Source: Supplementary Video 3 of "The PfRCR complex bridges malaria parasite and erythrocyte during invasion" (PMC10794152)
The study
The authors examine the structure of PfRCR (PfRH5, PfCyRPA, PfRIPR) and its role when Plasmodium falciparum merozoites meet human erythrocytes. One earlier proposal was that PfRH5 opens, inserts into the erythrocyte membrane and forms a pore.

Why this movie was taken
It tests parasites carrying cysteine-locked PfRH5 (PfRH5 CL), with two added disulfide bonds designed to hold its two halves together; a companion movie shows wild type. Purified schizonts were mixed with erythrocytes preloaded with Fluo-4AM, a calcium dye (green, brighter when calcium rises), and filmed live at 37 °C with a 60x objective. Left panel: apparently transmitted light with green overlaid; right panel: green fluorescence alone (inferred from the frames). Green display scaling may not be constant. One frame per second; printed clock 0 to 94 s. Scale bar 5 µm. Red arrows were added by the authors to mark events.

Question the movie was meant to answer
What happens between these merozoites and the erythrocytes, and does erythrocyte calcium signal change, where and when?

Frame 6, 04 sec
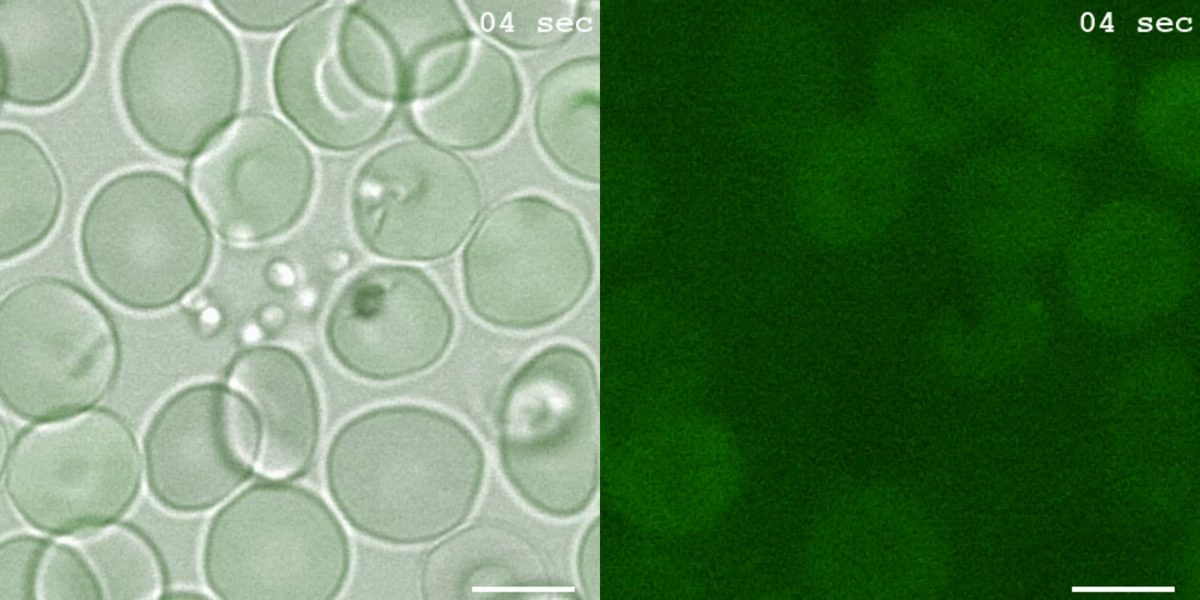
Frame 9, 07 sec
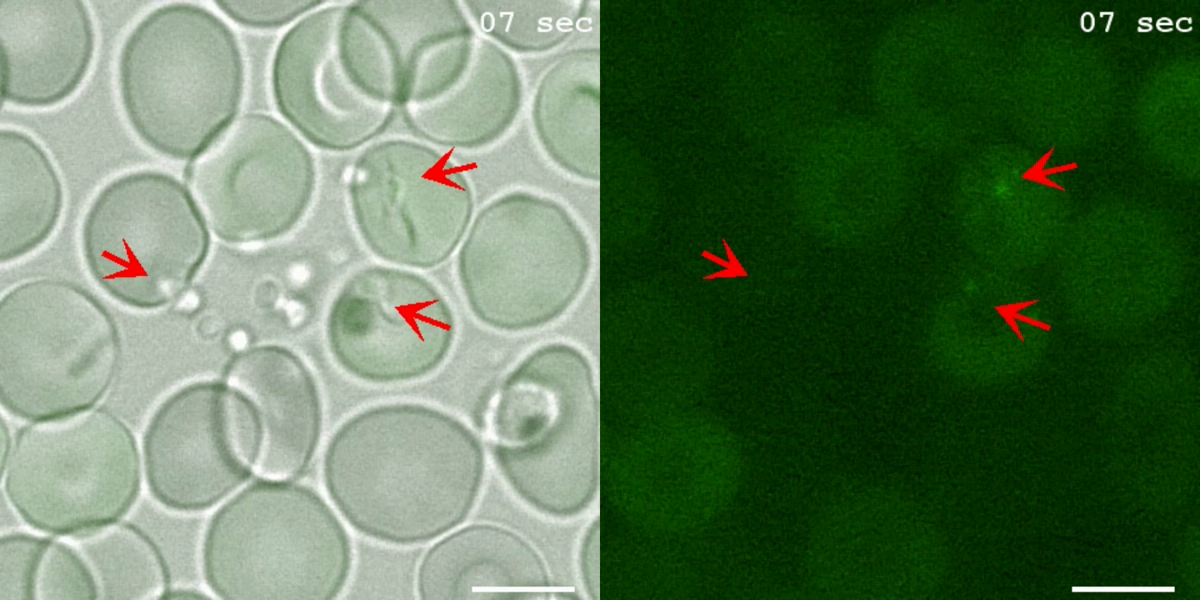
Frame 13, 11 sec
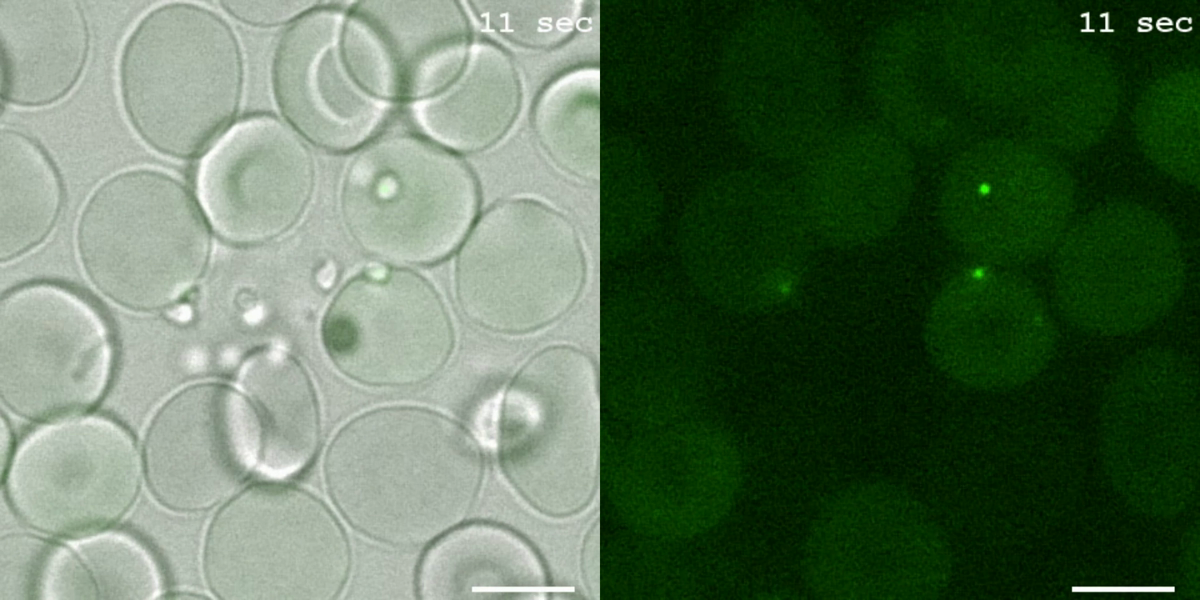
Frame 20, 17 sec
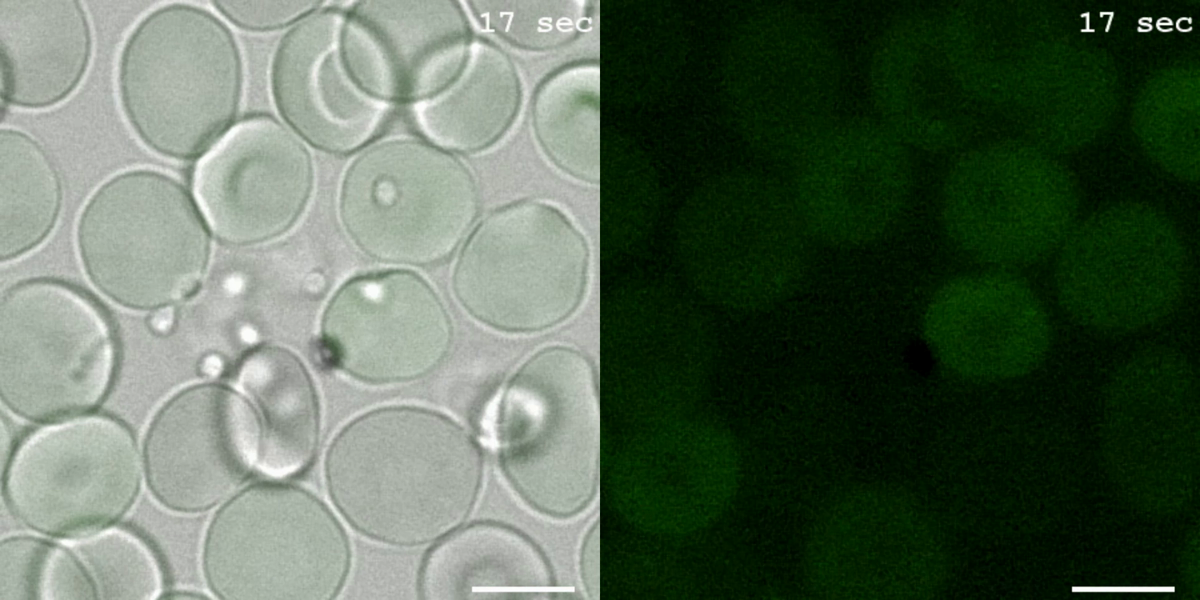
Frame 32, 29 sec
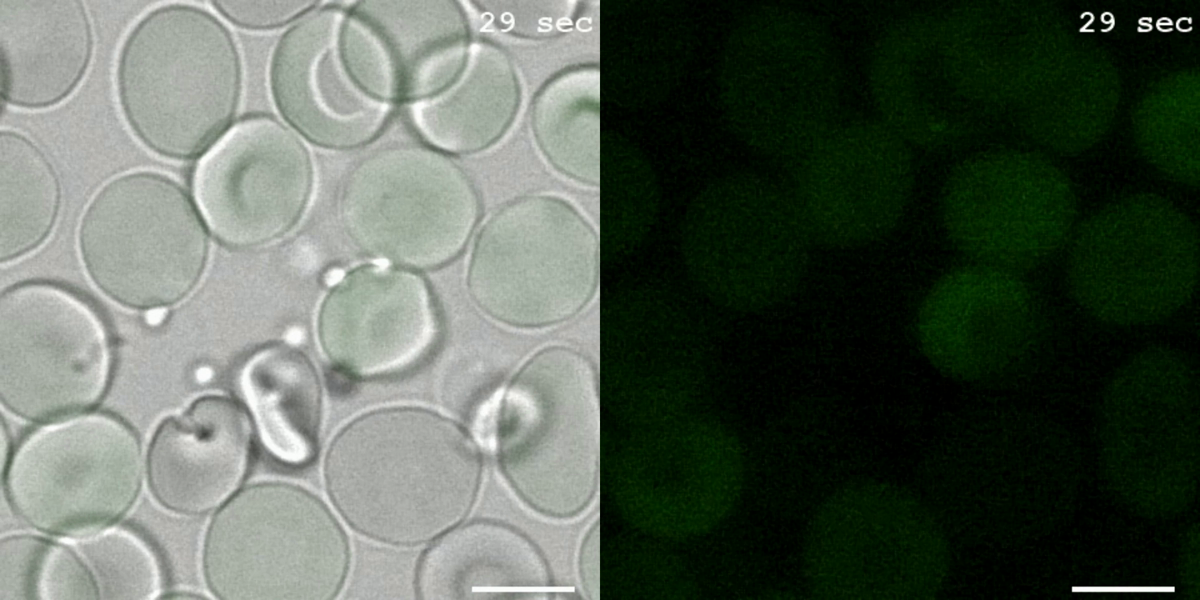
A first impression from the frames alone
The whole-cell calcium rise comes before the compact contact focus. Seen: the haemozoin-associated cell brightens throughout at 6 s, shows only a soft focus at 7 s and a compact one by 9 s. The fourth cell brightens at 35-36 s, with no focus at 35 s, a faint one at 36 s and a compact one at 37 s. Established: calcium entering at a point should be highest there first, although diffusion across an erythrocyte can finish within about one frame at this sampling. Inference: the focus may not be the plume that feeds the cytosol. It could be a second compartment filling afterwards, for example host Fluo-4 entering a calcium-rich apical organelle or nascent vacuole through a transient opening. Two separable events, a host-wide influx and then a local compartment signal, would need separate explanations. Focus and missed sub-second events remain alternatives.

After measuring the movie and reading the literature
Calcium rises cell-wide before the sharp invasion spot
In all seven red cells that responded to malaria parasites in two movies, calcium in the cell rose before the spot at the parasite became sharp, but only three cells clearly rose before any spot could be detected, and the order does not show where calcium enters.

What cannot be settled comes first: neither movie can show where calcium enters or which compartment makes the bright dot. That needs fast volumetric imaging with an inert dye and a rhoptry marker.

What is seen is an order of events. In all seven responding red cells, four with locked-PfRH5 parasites and three with wild type, the cytosol brightens before the dot at the parasite becomes sharp. The stronger claim, that the cell brightens before any dot, holds clearly in three of seven and ambiguously in a fourth; in the other three a soft or weak dot appears in the same frame.

The two cells named by the first reader are among the clear ones. The haemozoin-associated cell steps up in frame 8 while background and four control cells fade. A dot like that of frame 9, injected into frame 8, would have been detected; fainter dots would not. The fourth cell starts rising in frame 39, shows a faint dot in frame 40 and a sharp one in frame 41.

Some measurements go against a clean order. A free fit finds a broad blob near the haemozoin-cell contact in frame 8, where pigment also lies. That cell gains a little light near the contact one frame earlier. The first cell has faint spots near its later dot in frames 4 and 7, before it rises.

The inference of a separate host-wide influx is weaker than the order. The first rise tilts toward the contact in three of five cells tested: the fourth cell and wild-type cells A and C. The haemozoin cell and wild-type B show no tilt. Null frames are few, the wild-type C tilt could be halo from its soft dot, and deformation changes cell thickness. Contact entry is therefore favoured, not shown.

The idea of a distinct, confined signal remains plausible. In the fourth and first cells the dot narrows while its light grows, although the haemozoin cell is not monotonic. This idea is already in print: dye entering the rhoptry through an opening, and an apical punctum at membrane recoil.

The source paper's one figure of this experiment, Fig. 2h, scores flux as present or absent, and its authors call it very localised. The nearest opened paper reports cell-wide spread with or after the dot. What is left as new is the reversed order in three clear cells. A relevant paper could not be opened, and a hidden or diffuse dot remains the main rival.

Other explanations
1. A focus already there but diffuse, out of plane or hidden by pigment: about 30%. For: soft before sharp in most cells; broad frame-8 fit in the haemozoin cell and faint early spots in the first cell; amplitude 20 or less undetectable in haemozoin-cell frame 8. Against: a spot like that of frame 9 would have been detected; flux rises in the fourth and first cells, which simple refocusing should not cause.

2. Two independent events, a host-wide influx not at the contact (for example during deformation) and then a separate compartment signal: about 15%. For: no contact tilt in the haemozoin cell or wild-type B; 9-frame lag in wild-type B. Against: tilt in 3 of 5 cells; several merozoites touch wild-type B, so its spot may belong to another one.

3. Bleaching, display scaling or neighbour light: about 5%. Against: controls and background fade smoothly while contacted cells step up; wild-type background is nearly steady at 94 to 90.

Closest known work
NEAREST: PMC4344246 (Weiss 2015, passages opened). Same: Fluo-4 erythrocytes, punctate apical signal near the end of deformation, and the proposal that host Fluo-4 enters the rhoptry through an opening, which is the first reader's compartment idea. It also reports a strong flux spreading into the cell simultaneous with or immediately after the punctum (5.2% of invasions). Differs: no cell-wide rise before the punctum in the passages read. Left as new: only that order.

- PMC8206130 (Geoghegan 2021, passages opened). Same: punctum at the apical end at membrane recoil, dye-into-organelle reading. Differs: 2.8 s per volume; no such order in the passages read.
- PMC9712106 (passages opened). Same: flux often concurrent with recoil. Differs: no such order in the passages read.
- Introini 2018: from memory only, not found by search, and the id tried was not in the open collection. It may already contain this order.

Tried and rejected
- Bleaching or display scaling: rejected with controls and background.
- Opposite-rim spot in the haemozoin cell as the focus: a separate spot seen from frame 6.
- Constant spot coming into focus: disfavoured by flux in the fourth and first cells, not excluded; the haemozoin cell is not monotonic.
- "Even rise first": not upheld in 3 of 5 cells tested; unresolved in the haemozoin cell and wild-type B.
- "Rise before any focus in every cell": came out against, 3 clear of 7.
- Wild-type C detections in frames 16-17 coincide with the printed arrow.
- Fits with sigma at or near 13 px discarded.

